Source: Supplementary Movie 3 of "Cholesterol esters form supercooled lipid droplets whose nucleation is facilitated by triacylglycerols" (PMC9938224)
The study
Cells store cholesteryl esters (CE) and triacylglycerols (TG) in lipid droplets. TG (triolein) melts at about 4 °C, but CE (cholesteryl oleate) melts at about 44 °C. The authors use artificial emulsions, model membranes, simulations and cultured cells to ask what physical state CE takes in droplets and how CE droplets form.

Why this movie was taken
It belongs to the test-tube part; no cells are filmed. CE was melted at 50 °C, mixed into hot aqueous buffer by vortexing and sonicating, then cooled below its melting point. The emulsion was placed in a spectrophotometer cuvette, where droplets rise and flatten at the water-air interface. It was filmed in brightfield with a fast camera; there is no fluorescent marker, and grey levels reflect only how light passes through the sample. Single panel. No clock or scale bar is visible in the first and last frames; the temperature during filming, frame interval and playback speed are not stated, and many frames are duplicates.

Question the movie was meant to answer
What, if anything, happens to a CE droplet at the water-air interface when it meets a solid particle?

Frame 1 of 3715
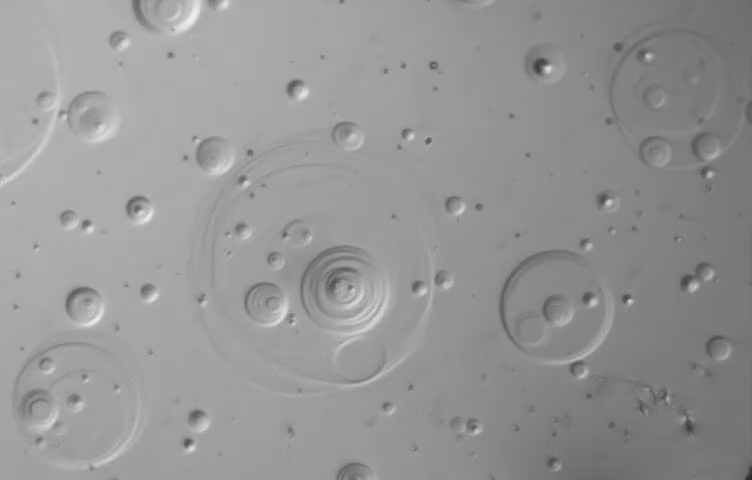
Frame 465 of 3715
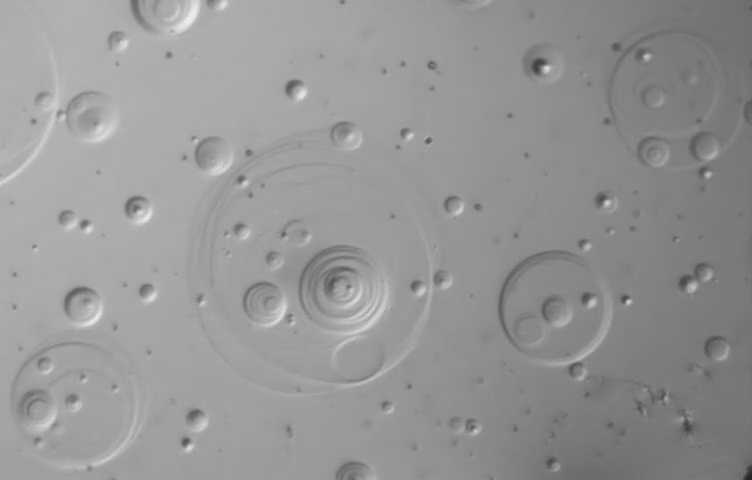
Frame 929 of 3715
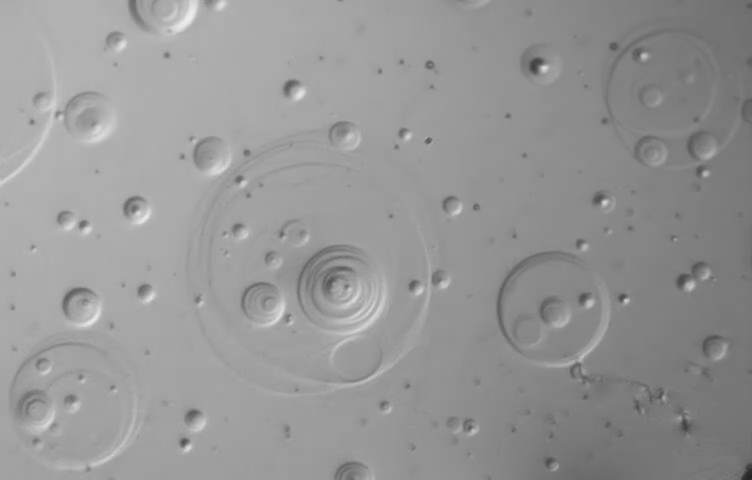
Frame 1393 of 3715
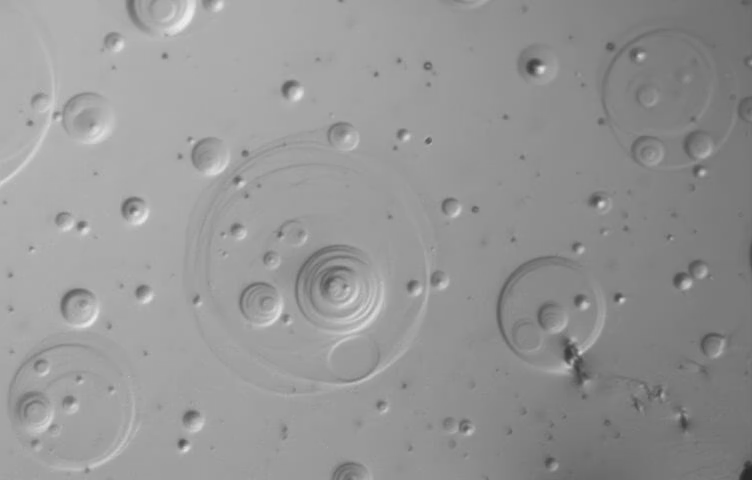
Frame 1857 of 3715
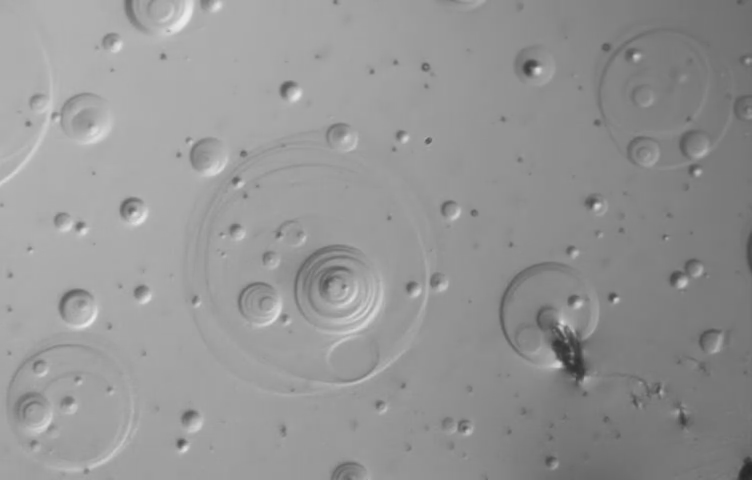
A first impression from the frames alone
Solid CE passes from droplet to droplet through a pierced contact, without ordinary coalescence. The small droplet lies against or very near the lens rim from the start, and the two do not merge. After the strand meets it (about 530), it becomes angular. By 929-1061 only a thin, pronged remnant is left, with a bright point on the lens rim, and the dark solid enters the lens only after that. The droplet seems largely emptied, so its fluid probably drained along the bridge or joined the crystal. In fat emulsions, crystals that pierce the film between droplets are known to cause partial coalescence. That CE does the same here is inference. If so, one seeded droplet could convert a cluster of touching droplets, and the limiting step would be crossing the thin film between them.

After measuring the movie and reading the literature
Freezing fat droplet seeds its close neighbour
In one filmed case, a small liquid droplet of cholesteryl ester froze from the side met by solid debris, its solid reached the edge of a larger droplet close beside it, and the larger droplet then froze from that point although the two had not visibly merged.

Three things could not be tested: whether a film was pierced (the gap is a few pixels), whether liquid passed (no dye), and whether the event repeats (n = 1; 0 of 2 other movies).

Cholesteryl oleate droplets here are liquid below their melting point and freeze when seeded. The first reader noticed that the seed does not reach the large lens directly; a small droplet lies between. The pixels confirm this. Until about frame 450 the two are separate outlines about 4 px apart. The strand closes in, and the facing edge of the droplet darkens at 470-505. A flat solid face then replaces that side, and by 876-911 its upper corner points at the lens rim. A bright rim point appears there at 925-995 and dark solid enters the lens from about 1030. The lens radius is unchanged through bridging and falls only as solid grows inside.

Movie 2 shows one ordinary merger of what looks like the same lens: within one 8-frame step a larger droplet is absorbed and the lens widens from about 47.5 to 53 px, later 55. Nothing like it is seen here.

The draining idea fares less well. The droplet was still 8.0 px wide at 960 and 6.6 px at 1128, and its edge moved no faster after the bridge than before (0.69 against 0.71 px per 100 frames, noisy). Later its site filled entirely with solid, solid spread beyond it, and the lens shrank and moved about 12 px towards it. Freezing in place, then feeding from the lens, is simpler, though projected darkness is not volume. The lens radius could not have revealed slow drainage of so small a droplet.

Evidence against: one of 27 followed droplets solidified with no visible seed, so hidden seeds exist and independent freezing of the lens is possible, though it would have to coincide with the corner. An unseen strand or brief liquid neck also remains possible. Twenty-four of 27 droplets did not change, so freezing was local.

The paper says only that CE droplets crystallised on meeting seeds. Fig. 1C pictures the small droplet and then solid across both, without comment; Supplementary Fig. 1 shows no such spread. The nearest opened mechanism is ice bridging between supercooled water droplets, followed by crystals thought to pierce emulsion films. What remains new is one direct view in cholesteryl ester, in bare droplets at an air-water interface. Seeding as cause is inferred; relevance to coated droplets or cells is untested.

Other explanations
1. Strand itself reached the lens, droplet a bystander: about 8%. The visible strand ends at the droplet's lower right; the link to the rim is the new solid at the droplet's edge. A strand below resolution is not excluded.

2. Brief liquid neck formed at the bridge and carried the solid across: about 10%, partly overlapping with the best account. The crescent outlives the bridge by about 200 frames, which argues against free flow only.

3. Independent nucleation in the lens at that place and time: about 4%. For: 1 of the 27 followed droplets solidified with no visible seed, and dark solid also appears in the lens cut by the right frame edge. Against: it would have to start within a few px of the corner on a rim about 350 px round, just as the corner arrived.

4. Droplet and lens were already one fluid: about 3%. Two outlines about 4 px apart for over 900 frames without relaxing. A thin shared CE film on the water surface is not visible in brightfield and not excluded.

5. Artefact of drift, focus or splice: under 1%. Drift is smooth and corrected.

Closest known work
Nearest mechanism, PMC4726256 (opened): frozen water droplets grow ice bridges that reach and freeze supercooled neighbours in a chain. Same: a solid bridge seeds a neighbour without merging. Differs: water, bridge fed by vapour.

PMC9938224 (source, opened): same event, described only as a CE droplet crystallising on a seed.

PMC9573016 (opened at passages): monoglyceride crystals 'may pierce' the interfacial film and cause partial coalescence. Differs: other lipid, inferred from still images.

PMC12059911 (opened at passages): cites Hindle 2000 on collision-mediated nucleation and Dickinson 1993 on mixed solid and liquid droplets; those papers were not opened.

PMC11714234 (abstract only): cholesterol crystals on lipid droplet surfaces.

Left as new: one direct view of a cholesteryl ester droplet relaying solid to a neighbour. Seven searches (24, 25, 26, 29, 30, 31, 36) found no report; they cover only open titles and abstracts.

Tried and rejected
- First lens fit started from a wrong centre and scattered by several px; refitted with about 0.2 px residuals.
- Lens growth as a test of drainage: too insensitive, not used as proof.
- First dark-area count used the lens's original disc and ignored its movement; replaced by a count against the moving lens and the droplet's disc.
- Sudden crescent loss at 1135-1170 as drainage: freezing, draining and being overrun by the lens rim cannot be told apart.
- Right-hand droplet as a second relay: no visible solid touches it, so not counted.
- Times in seconds: playback rate not given, so not assigned.

